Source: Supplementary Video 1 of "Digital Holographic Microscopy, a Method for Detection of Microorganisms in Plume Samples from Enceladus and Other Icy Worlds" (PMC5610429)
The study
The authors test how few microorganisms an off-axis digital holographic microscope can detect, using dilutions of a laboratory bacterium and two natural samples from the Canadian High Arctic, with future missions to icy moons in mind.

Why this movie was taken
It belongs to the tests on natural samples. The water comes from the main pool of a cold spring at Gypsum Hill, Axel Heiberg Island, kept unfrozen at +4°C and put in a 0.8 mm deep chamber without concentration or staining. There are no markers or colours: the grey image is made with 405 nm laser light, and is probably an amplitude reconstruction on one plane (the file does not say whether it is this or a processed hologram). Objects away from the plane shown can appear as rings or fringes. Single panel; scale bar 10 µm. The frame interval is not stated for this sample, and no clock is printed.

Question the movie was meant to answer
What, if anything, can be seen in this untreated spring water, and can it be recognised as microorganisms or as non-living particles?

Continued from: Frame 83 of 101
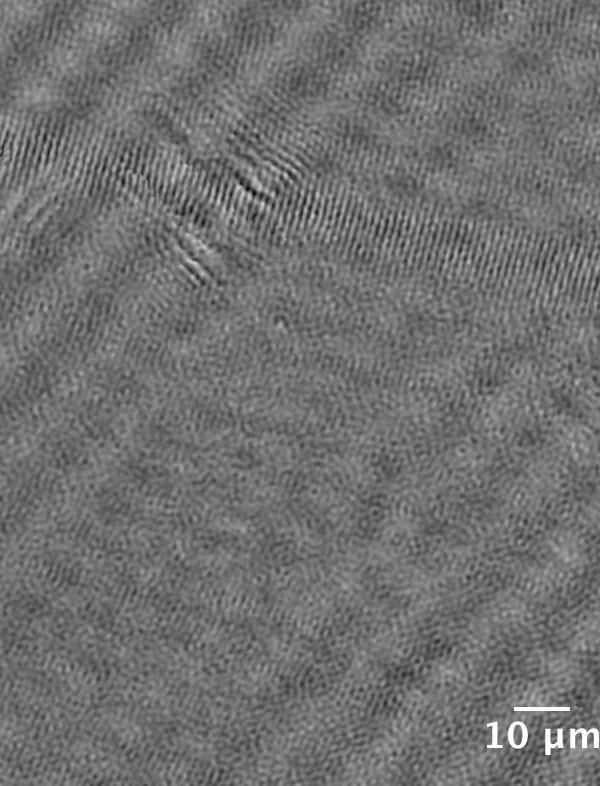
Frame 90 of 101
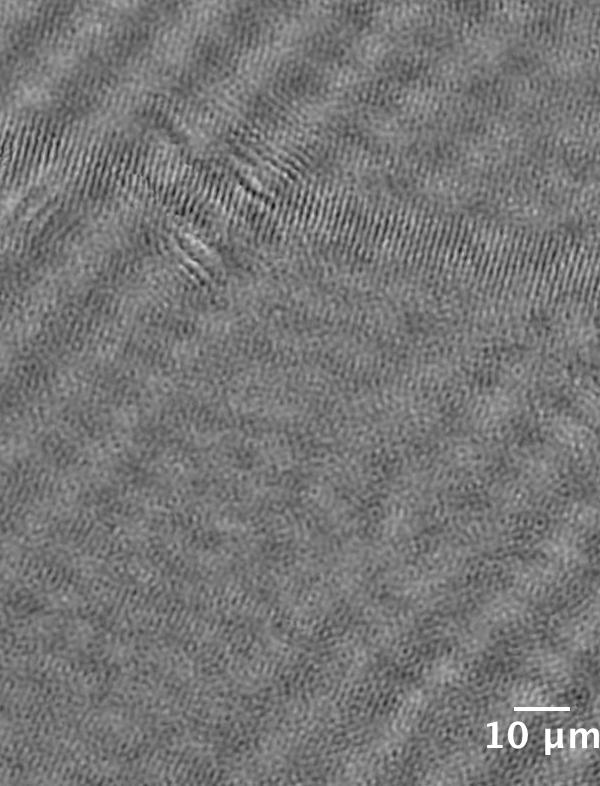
The small bright particle continues past its frame 83 position and can be followed in every new picture, moving about 2.5 µm closer to the interference band by frame 90. It loses contrast after 83 but does not vanish, so it was neither chance speckle nor a cell that darted out of the plane. Staying visible while travelling suggests it remains at nearly the same depth. The slow, even advance is what a carried cell or grain would show; a smooth, slow swimmer cannot be excluded without knowing the flow or the frame interval.

The older scatterer does not visibly change. Both fringe sets stay strong, with the same place, spacing and orientation, as they have since about frame 76. A loosely tethered cell rocking by Brownian motion would probably not hold so steady, so a fixed object or optical defect gains support, although a firmly attached cell could be just as still. Broad shading far from the band shifts meanwhile without altering the pair, so a drifting laser phase shared across the field does not by itself explain the earlier flicker.

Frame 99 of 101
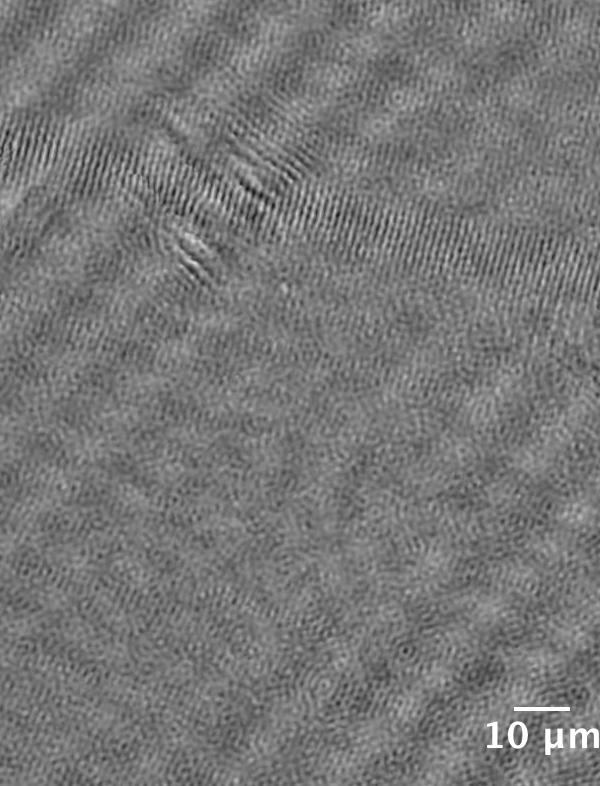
The small bright particle advances about 5 µm further toward the interference band and is among the clearest objects in the water. About 2 µm of this comes in the step to frame 99, where the shading of the whole field jumps again and time was probably skipped. It still neither turns nor reverses, so its behaviour remains that of something carried or sinking, although slow swimming along the same line would look alike.

The older scatterer does not visibly change: both fringe sets stay strong, in the same place and with the same spacing. This long steady spell adds to the case for a fixed object or optical defect, though a firmly attached cell could look the same.

Far from the band, a dark spot about 1 µm across with faint rings keeps its place from frame 90 to 99 and stands out slightly better toward the end. A weaker dark spot occupied the same place in the earlier frames, so it is more likely a stable background feature or a stuck grain than a free cell. At frame 99 other small ring patterns appear, but they have no track. One particle is thus clearly present, yet nothing so far can be recognised as a microorganism.

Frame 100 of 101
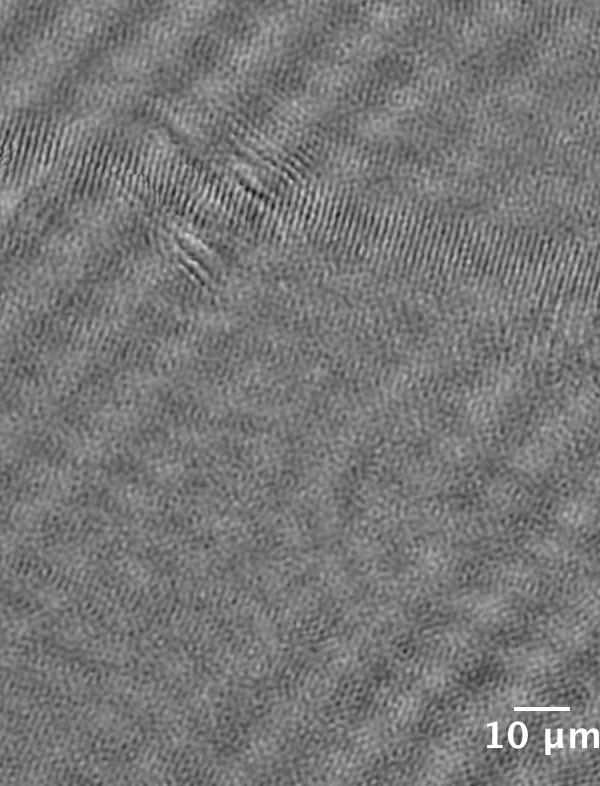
The small bright particle is still present and shifts by only about 0.6 µm over this single step, too little to separate drift from Brownian jitter. It lies about 17 µm from the lower fringe set, having come steadily from about 57 µm away, and nothing in its last step suggests a turn or a burst of swimming.

The small ring patterns I raised at frame 99 mostly do not hold up: the clearest ones near the dark spot can no longer be picked out. A drifting or swimming cell would carry its rings with it, so these were probably chance speckle. The dark spot about 1 µm across is still in place, with less distinct rings, as a stuck grain or a stable background feature would be. The older scatterer keeps its position and fringe spacing, with both sets slightly weaker, no more than its earlier flicker.

No microorganism can be recognised here. The moving particle could be a cell, but its passive-looking course does not distinguish it from a grain, and other sparse or motionless cells could still go undetected.

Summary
Spring water is a dilute suspension in which unstained cells and mineral grains reveal themselves by scattering and delaying laser light. Motile cells can outrun or cross a current, whereas non-motile cells and grains jitter, sink or drift.

One small particle crosses the water. A bright spot roughly 1 µm across, already present at frame 1, travels about 53 µm toward the interference band by frame 100. It is faint from about frames 17 to 30 but otherwise can be followed, and the mark at frame 83 is this particle. Its path is nearly straight, with about 1 µm of sideways wander and no sustained reversal. The 101 frames hold only 65 different pictures, and at frames 14, 32, 46, 63, 83 and 99 the particle and the background shading jump together, so time was probably skipped.

Beside the band, a second scatterer shows paired fringes. They repeatedly strengthen and fade (nearly lost at frames 32, 41, 55 and 62), returning in the same place with the same spacing, and stay strong from about frame 76. This favours a stationary object or optical defect, though a firmly attached cell remains possible. A dark spot far from the band stays put throughout and is probably background. No growth or division is visible.

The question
The movie answers partly. Something besides speckle can be seen: a moving particle, clear at frames 44, 83 and 99, and the stationary paired fringes, clear at 78 and 100. Neither can be recognised as a microorganism or assigned to a non-living particle. The particle has a bacterium's size and brightness, and its track shows that it is real, but steady one-way travel is what a current or sinking would also give. In other work with this kind of microscope, sample drift was common and non-motile prokaryotes could not be told from debris [PMC4728210].

I therefore saw no recognisable microorganism, but this does not show the water was lifeless. At the roughly 10⁴ cells per ml reported for these spring waters [PMC10494364], this small area would hold only about 0.1 cell through the full depth, so even one cell would be fortunate.

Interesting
1. The particle moves far more than it wanders. Drift or sinking is my preferred reading, with moderate confidence; slow swimming is possible. A known frame interval, other particles as flow markers, tracking through depth and a comparison after the flow is stopped or the cells are killed would separate these. A DNA stain could show whether it is a cell.

2. The stationary scatterer goes from faint, through intermittent, to persistent. A cell or grain could be becoming firmly held on the wall, but chamber drift or changing background subtraction could do the same. My confidence in a biological cause is low. Refocusing the hologram through depth, then flushing the chamber and imaging filtered water, would test whether it is a real object on the wall.

3. No unmistakable swimmer is seen. Cells could be few, non-motile or slowed by cold and handling. Tracking through the full depth, cell counts, and gentle warming or added sulfide under low oxygen would help separate these possibilities.

